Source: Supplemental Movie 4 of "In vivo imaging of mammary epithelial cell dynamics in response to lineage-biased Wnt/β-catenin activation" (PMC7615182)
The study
The authors film the mammary epithelium of living, anaesthetised pubertal female mice through an implanted imaging window, and test what constitutive Wnt/β-catenin activation does when targeted to luminal or basal cells.

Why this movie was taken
It is one of the short-term time-lapses of the luminal-targeted mutant (N1Cre/β-cat). Tamoxifen triggers Cre in Notch1-expressing cells, which switches them and their progeny from membrane tdTomato to membrane GFP and stabilises β-catenin. Green: recombined cells, described as luminal epithelial cells; GFP comes from a separate reporter, so it is an indirect mark of the mutation. Red: non-recombined cells. Single panel, multiphoton microscopy; short-term imaging was early after induction (up to about 72 h). Stated length 16 h, with time-lapses described as one stack every 30 min; the file has 24 frames, fewer than this implies, so the exact frame interval is unsure. No clock or scale bar is visible in the first and last frames.

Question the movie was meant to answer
How do the green cells behave, in shape, position and number, over several hours early after β-catenin stabilisation, and what does the surrounding epithelium look like?

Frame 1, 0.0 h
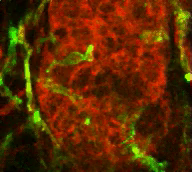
The mammary duct is a tube with an inner layer of luminal cells around a lumen and an outer basal, contractile layer, embedded in fatty, vascularised stroma. In puberty it grows and branches, and luminal cells normally stay polarised within their layer while Wnt signalling is kept local. Here Notch1-driven Cre stabilises β-catenin, which acts both as Wnt transcriptional effector and as a cadherin partner, so both fate and adhesion could shift. The experiment asks how recombined cells behave soon afterwards.

At the start, a broad mass of tightly packed, tdTomato-outlined cells forms the epithelium, with sharp lateral borders against darker stroma. Recombination is sparse within it: one GFP cell has a swollen body drawn out into processes at both ends, and a second lies stretched among unrecombined neighbours. This is less compact than a typical columnar luminal cell, but one frame cannot show whether it reflects β-catenin, movement or an intraepithelial immune cell. Several GFP cells retain tdTomato signal, consistent with recent switching, although overlapping cells could look similar.

The brightest, thinnest GFP profiles run alongside the duct, outside its border. They are probably stromal or endothelial, since Notch1 is also active in vessels, so not every GFP cell should be assumed luminal.

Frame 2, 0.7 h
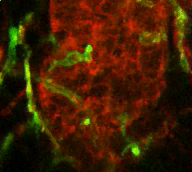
The recombined cells inside the duct are holding their places. The two-process GFP cell keeps its body and both ends against the same neighbours, while its brighter tip becomes rounder and its outline clearer. The stretched GFP cell beside it is almost unchanged. This argues against a fast-crawling leukocyte, though resident ductal macrophages are known to stay put while moving their processes. If these cells are luminal, β-catenin stabilisation has not made them migrate or divide visibly in this interval.

The larger change is at the stromal edge. A rounded dark space with a thin tdTomato rim, probably an adipocyte, lies against the epithelium, and GFP processes curve around it. The thick GFP arm that ran away from it is gone, leaving a compact bright body with a fine arched process. This could be a stromal or immune cell retracting, but other stromal profiles vanish too and the duct border is redrawn, so a small focal shift is at least as likely.

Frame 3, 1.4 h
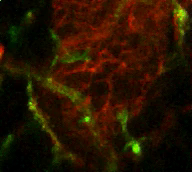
The optical section has probably moved toward the duct's outer surface, so most of this change reflects depth rather than behaviour. The solid mass of tdTomato-outlined cells gives way to thin, elongated strands and a looser network, as might be expected near the basal layer and its stromal sheath. Stromal GFP profiles on both sides fade or shorten at the same time, which independent cell movements would not readily explain.

The stretched GFP cell I placed inside the duct now looks like part of a long band that continues into the stroma and across the epithelium. That fits a capillary or stromal process lying over the duct better than a luminal cell.

The two-process GFP cell has lost its bright tip and rounded body from view, leaving a flatter segment in the same place. Retraction is possible, but a different slice through it is likelier. GFP processes also line a rounded dark space, probably an adipocyte, that indents the duct. The compact GFP body beyond the duct stays put. No division is visible.

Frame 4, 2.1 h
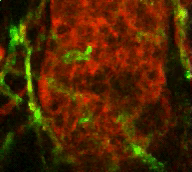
The GFP cell inside the duct keeps its body and bright angled tip among packed tdTomato-labelled neighbours, but it no longer shows the long process that reached the near flank at 0.7 h. The solid epithelium, its sharp border and the stromal profiles return almost to their starting brightness, so the tip and body were lost from view at 1.4 h because of depth. The missing process is harder to explain that way, and the cell has probably withdrawn it from the duct's edge. That would mean releasing adhesion to basal cells or matrix while keeping the opposite end attached. No division is visible. A luminal cell giving up its basal contact and a resident macrophage drawing in an arm would look alike here.

The oblique band dims as the epithelium sharpens, which supports a capillary or stromal process lying over the duct. Outside, the straight, thin GFP profile along the flank is complete again, probably a vessel or stromal cell. The compact body beyond the duct again has a thick arm pointing away from it, so the apparent retraction at 0.7 h was probably focal too.

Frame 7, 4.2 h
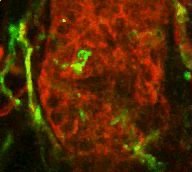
The GFP cell within the duct is now remodelling its body, so it is anchored only in its general location. Its elongated body first becomes brighter at both ends. By 3.5 h most of the GFP membrane has gathered toward the angled tip, while the opposite end has thinned to faint fragments. By 4.2 h the former tip has broadened into a loop joined to a compact, bright body. The straight flanking profile in the stroma stays nearly constant, which favours real shape change over a focal shift alone.

Redistribution like this implies actomyosin contraction and local adhesion turnover. It does not by itself point to stabilised β-catenin or to a macrophage: in a companion film of the same Notch1 reporter without the mutation, GFP luminal cells in an end bud are also branched and change outline about as much over comparable intervals. The separated pieces are not evidence of division, since a thin connection could lie out of plane.

At the duct's edge, the stromal GFP cell gains a second arm beside the probable adipocyte, reaching nearly two cell widths by 3.5 h while the outward arm persists. A smaller GFP profile deeper in the epithelium changes orientation, then dims. The tdTomato-labelled epithelium keeps its overall architecture.

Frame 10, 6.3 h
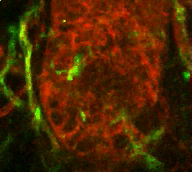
The GFP cell inside the duct keeps remodelling and now extends rather than gathers. Its open loop narrows to a bright bead and curved arm by 5.6 h, then merges into the rest of the cell by 6.3 h. Meanwhile the compact body lengthens toward the nearer flank and the rounded end of the epithelium: a small hollow opens at its leading end at 5.6 h, and a bright foot fills that site at 6.3 h. The stromal profile alongside the duct barely moves, so tissue drift does not explain this. The cell is probably pushing membrane out by actin assembly at one end while withdrawing the other, and its centre shifts by nearly half a rounded-cell width.

The withdrawal leaves marks. By 5.6 h one small GFP bead sits near the former angled tip and another on the flank side, where the long process had been; they could be membrane left behind or the ends of very thin tethers. A thin side process also joins the body to a formerly separate piece by 6.3 h, supporting one branched cell over division. Hollows and fine processes would fit either a luminal cell changing its contacts or a ductal macrophage.

The smaller GFP profile brightens again in place, so its dimming was probably focal. The tdTomato-labelled epithelium remains broadly intact.

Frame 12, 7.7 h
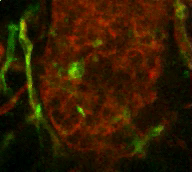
The GFP cell inside the duct reverses its extension and rounds up. By 7.0 h its body has shortened and thickened, and its side process has broken into faint beads. By 7.7 h the foot is drawn in, leaving a compact, nearly round body with dim fragments beside it. Cortical actomyosin tension combined with loss of adhesion at the tips could produce this. A luminal cell losing its contacts, a cell rounding before mitosis and a macrophage pulling in its arms remain possible; no division is visible. A companion film of the same mutant shows a columnar GFP cell draw in its process to the duct's edge and round up within the epithelium, so this behaviour is not unusual here.

Focus accounts for some other changes: the tdTomato signal dims, and the stromal body and its processes fade together at 7.7 h. The stromal cell's outward arm drops out of view, however, while its arm beside the adipocyte stays clear, so one arm may have been withdrawn. The flanking stromal profile persists, so the main cell's rounding is probably at least partly real.

The smaller GFP profile tilts and thins in place. An elongated GFP patch that appears among unrecombined cells by 7.0 h persists, and may be a cell or process entering the plane rather than newly recombined.

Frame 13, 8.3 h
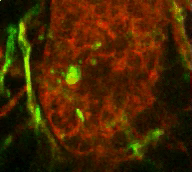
The GFP cell inside the duct stays rounded rather than re-extending, and the dim fragments around it resolve into several small, separate round bodies. This could suggest apoptotic blebbing, in which caspase-driven actomyosin contraction pinches a cell apart, but the pattern fits withdrawal better. Two of the beads have been in place since 5.6 h, one on the flank side and one near the former angled tip, so they were not newly pinched from the rounded body. They are probably remnants or attached ends of the two processes the cell drew in. The body itself is bright and smooth, without visible fragmentation.

The body also has two parts, with a smooth, rounded cap carrying both GFP and tdTomato at one end. This could be tdTomato persisting after recombination, an overlapping unrecombined neighbour, or one engulfed by a phagocyte. It does not show division, since no cleavage furrow or two clear daughters are visible.

The flanking stromal profile and the tdTomato-labelled epithelium brighten too, so the cell's added brightness is probably focal, and about half its slight displacement follows the tissue. The stromal cell's outward arm does not return with this recovery, which makes its retraction more likely. The smaller GFP profile and surrounding epithelium keep their arrangement.

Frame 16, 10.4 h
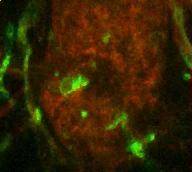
The GFP cell inside the duct leaves its rounded state, spreads again and shifts along the duct toward the rounded end of the epithelium. The body stays compact through 9.0 h, becomes broader and pitted by 9.7 h, then by 10.4 h forms a large, thin-walled GFP ring toward the near flank, with dense, lobed membrane on the opposite side. Between the last two frames its centre moves by about half a rounded-cell width, while the bright node on the flanking stromal profile stays put. Survival and renewed spreading weaken an apoptotic reading.

The several beads reduce to two clear ones, which keep their places as the cell moves away. At 9.7 h a faint thread seems to tie the flank-side bead to the cell. Remnants left on neighbouring cells, or the ends of fine tethers, would explain this.

The ring is roughly cell-sized and holds dim signal. It may be the cell's own outlined body, a large bleb or vacuole, or a phagocytic cup around a neighbour; its shape alone does not identify a macrophage. Division is not visible.

Blurred tdTomato and the dimmer flanking profile at 10.4 h indicate another depth shift, which may contribute to the abrupt new shape and to the brighter stromal body. The stromal cell's arm beside the adipocyte also shortens by then. The smaller GFP profile shortens stepwise to a dot, through rounding or tilting.

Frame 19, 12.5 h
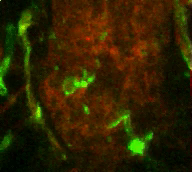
The GFP cell inside the duct settles into a polarised, branched form at its new site, with a thin-walled round compartment on one side and active processes on the other. By 11.1 h its dense, lobed side has drawn out into two short arms. They still diverge at 11.8 h, and by 12.5 h have become knobbed, while the compartment dims at first but stays. Arms like these need local actin-driven protrusion, and the knobs probably mark partial retraction or membrane bunching. The cell does not travel further, and the two small beads still sit where its first processes ended.

The ring's persistence for about two hours makes a simple bleb unlikely, since blebs elsewhere retract within minutes. It also weakens an open phagocytic cup: the ring could be the cell's own body or an already engulfed neighbour. Branching does not separate the candidates, because GFP luminal cells in the companion film without the mutation also branch.

The smaller GFP profile re-elongates from a dot at a new angle. At the duct's edge the stromal cell rounds up: its body dims with the whole field at 11.1 h, then becomes broad and bright, with only a short arm beside the adipocyte. A faint link joins it to the bent process at the epithelium by 11.8 h, so these are probably one cell. No division is visible, and the tdTomato-labelled epithelium stays broadly intact, though its cell outlines are blurred.

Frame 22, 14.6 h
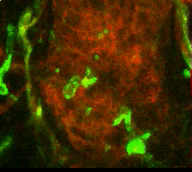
The GFP cell inside the duct now looks like two units, so one polarised, branched cell is a less secure reading. The bridge between the round compartment and the arms thins by 13.2 h and is faint enough at 13.9 h to look like a gap, although weak GFP signal remains between the parts. The compartment narrows into an oval, while the knobbed arms merge into a dense wedge that keeps one side process. By 14.6 h the two nearly touch again, and an internal membrane appears to split the oval into two chambers.

Actomyosin contraction could be stretching one cell into a thin neck that lies partly out of plane. Two adjoining cells parting, late separation after an unseen division, or a phagocyte beside an engulfed body would look similar. No furrow or mitotic sequence is visible, so I would not count a division.

Deeper among the unrecombined cells, the elongated GFP patch first seen at 7.0 h resolves into two small spots by 14.6 h. They are much smaller than the main cell and could be a process or fragment breaking up, so they are weak evidence of a new cell.

The smaller GFP profile rounds, then tilts the opposite way in place. The stromal body, its thickened bent process and the tdTomato-labelled epithelium brighten together by 14.6 h, which suggests another depth shift. The epithelium otherwise stays intact.

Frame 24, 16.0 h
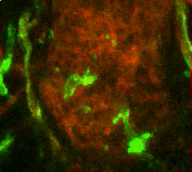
The GFP cell inside the duct draws its two parts back together, which favours a single cell with a flexible neck over separation. A thin bridge spans the gap by 15.3 h and has thickened by 16.0 h. The round compartment narrows into a tapered, partly open loop and loses its internal partition, so that partition was probably a membrane fold or a passing slice. On the other side, the arms consolidate into a compact body with one fine process. Renewed adhesion or cortical contraction could do this, but two touching cells remain possible.

The stromal cell keeps its rounded body, short arm and the continuous GFP link to its bent process, which strengthens the view that it is one branched cell. The smaller GFP profile rounds and dims in place. The deeper patch remains as two small spots, whose alignment changes.

Over the movie, the main cell reshapes repeatedly and ends about one and a half rounded-cell widths along the duct from its start, while the two beads near its former ends have kept the same spacing since 5.6 h. No division is visible, and the tdTomato-labelled epithelium keeps its overall form. That is local motility without evident expansion. A luminal cell is the simplest reading for this reporter, but a macrophage is not excluded.

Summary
The pubertal mammary epithelium depends on cadherin contacts and local Wnt signalling to hold luminal cells in place while it grows, and stabilised β-catenin could disturb both adhesion and fate. Here a few GFP cells sit within a packed, tdTomato-labelled mass with a rounded end and no clear lumen, and one is conspicuously active. It loses its process to the near flank by 2.1 h, remodels and extends from 3.5 to 6.3 h, and rounds up at 7.7–9.0 h. By 10.4 h it has spread into a ring with lobed membrane; it branches by 11.1 h, thins almost to a gap at 13.9 h, and is rejoined by 16.0 h. Such cycles imply actin-driven protrusion and actomyosin contraction.

The cell also moves. Relative to the flanking stromal profile it ends about one and a half rounded-cell widths along the duct, nearly all of it by 10.4 h, partly through an abrupt shift that coincides with a change in depth. Two small GFP beads near its former ends keep their spacing from 5.6 h onward, as remnants or tether ends would. The surrounding epithelium keeps its general architecture, although cell outlines blur after 9.7 h.

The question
The movie answers this partly. Shape is the clearest result: one GFP cell inside the duct changes repeatedly (0.0, 7.7, 10.4 and 16.0 h), whereas the smaller profile mainly rounds and tilts, partly through focus. Position changes modestly, by directed shifts rather than free migration. Number shows no convincing increase: no furrow or mitotic sequence appears, and the near-gap at 13.9 h closes by 16.0 h. A GFP patch seen from 7.0 h resolves into two spots by 14.6 h, but these are too small to count as daughters. The unrecombined epithelium remains cohesive, without visible budding.

The motility cannot be attributed to β-catenin. In a companion film of the same reporter without the mutation, GFP luminal cells in an end bud also branch and change outline about as much over similar intervals. In a second film of the mutant, one columnar cell rounds up while a neighbour stays columnar, so behaviour varies between GFP cells.

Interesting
1. The main cell is more likely luminal than a macrophage, with moderate confidence. One day after induction in puberty, Notch1-reporter cells in ducts were found only in the luminal layer (PMC4331521), and inner end-bud body cells are incompletely polarised and loosely held (PMC5488158), which could permit such movement. However, branched leucocytes do lie between the two epithelial layers of virgin ducts (PMC7003847). Staining the same cell for keratin 8, E-cadherin, CD45 and F4/80, with full z-stacks, would separate these.

2. A GFP cell at the duct's edge changes from branched to rounded. It has an arm pointing outward and gains another beside a probable adipocyte from 2.8 h. The outward arm disappears by 7.7 h and remains faint or absent when brightness recovers, the other shortens by 10.4 h, and the body is large and bright from 11.8 h. Its bent process to the epithelium is present for most of the film, so this is loss of arms rather than reversal of polarity. I am moderately sure of the retraction, less of the brightening, since depth shifted. Volumetric tracking with Cx3cr1 or Pdgfra reporters would identify it.

3. Many GFP profiles lie in the stroma, probably endothelial or perivascular. If these cells also carry stabilised β-catenin, they could affect the epithelium indirectly. The location is fairly certain; identity and mutation are not. CD31 and nuclear β-catenin staining, compared with epithelium-restricted Cre, would test it.

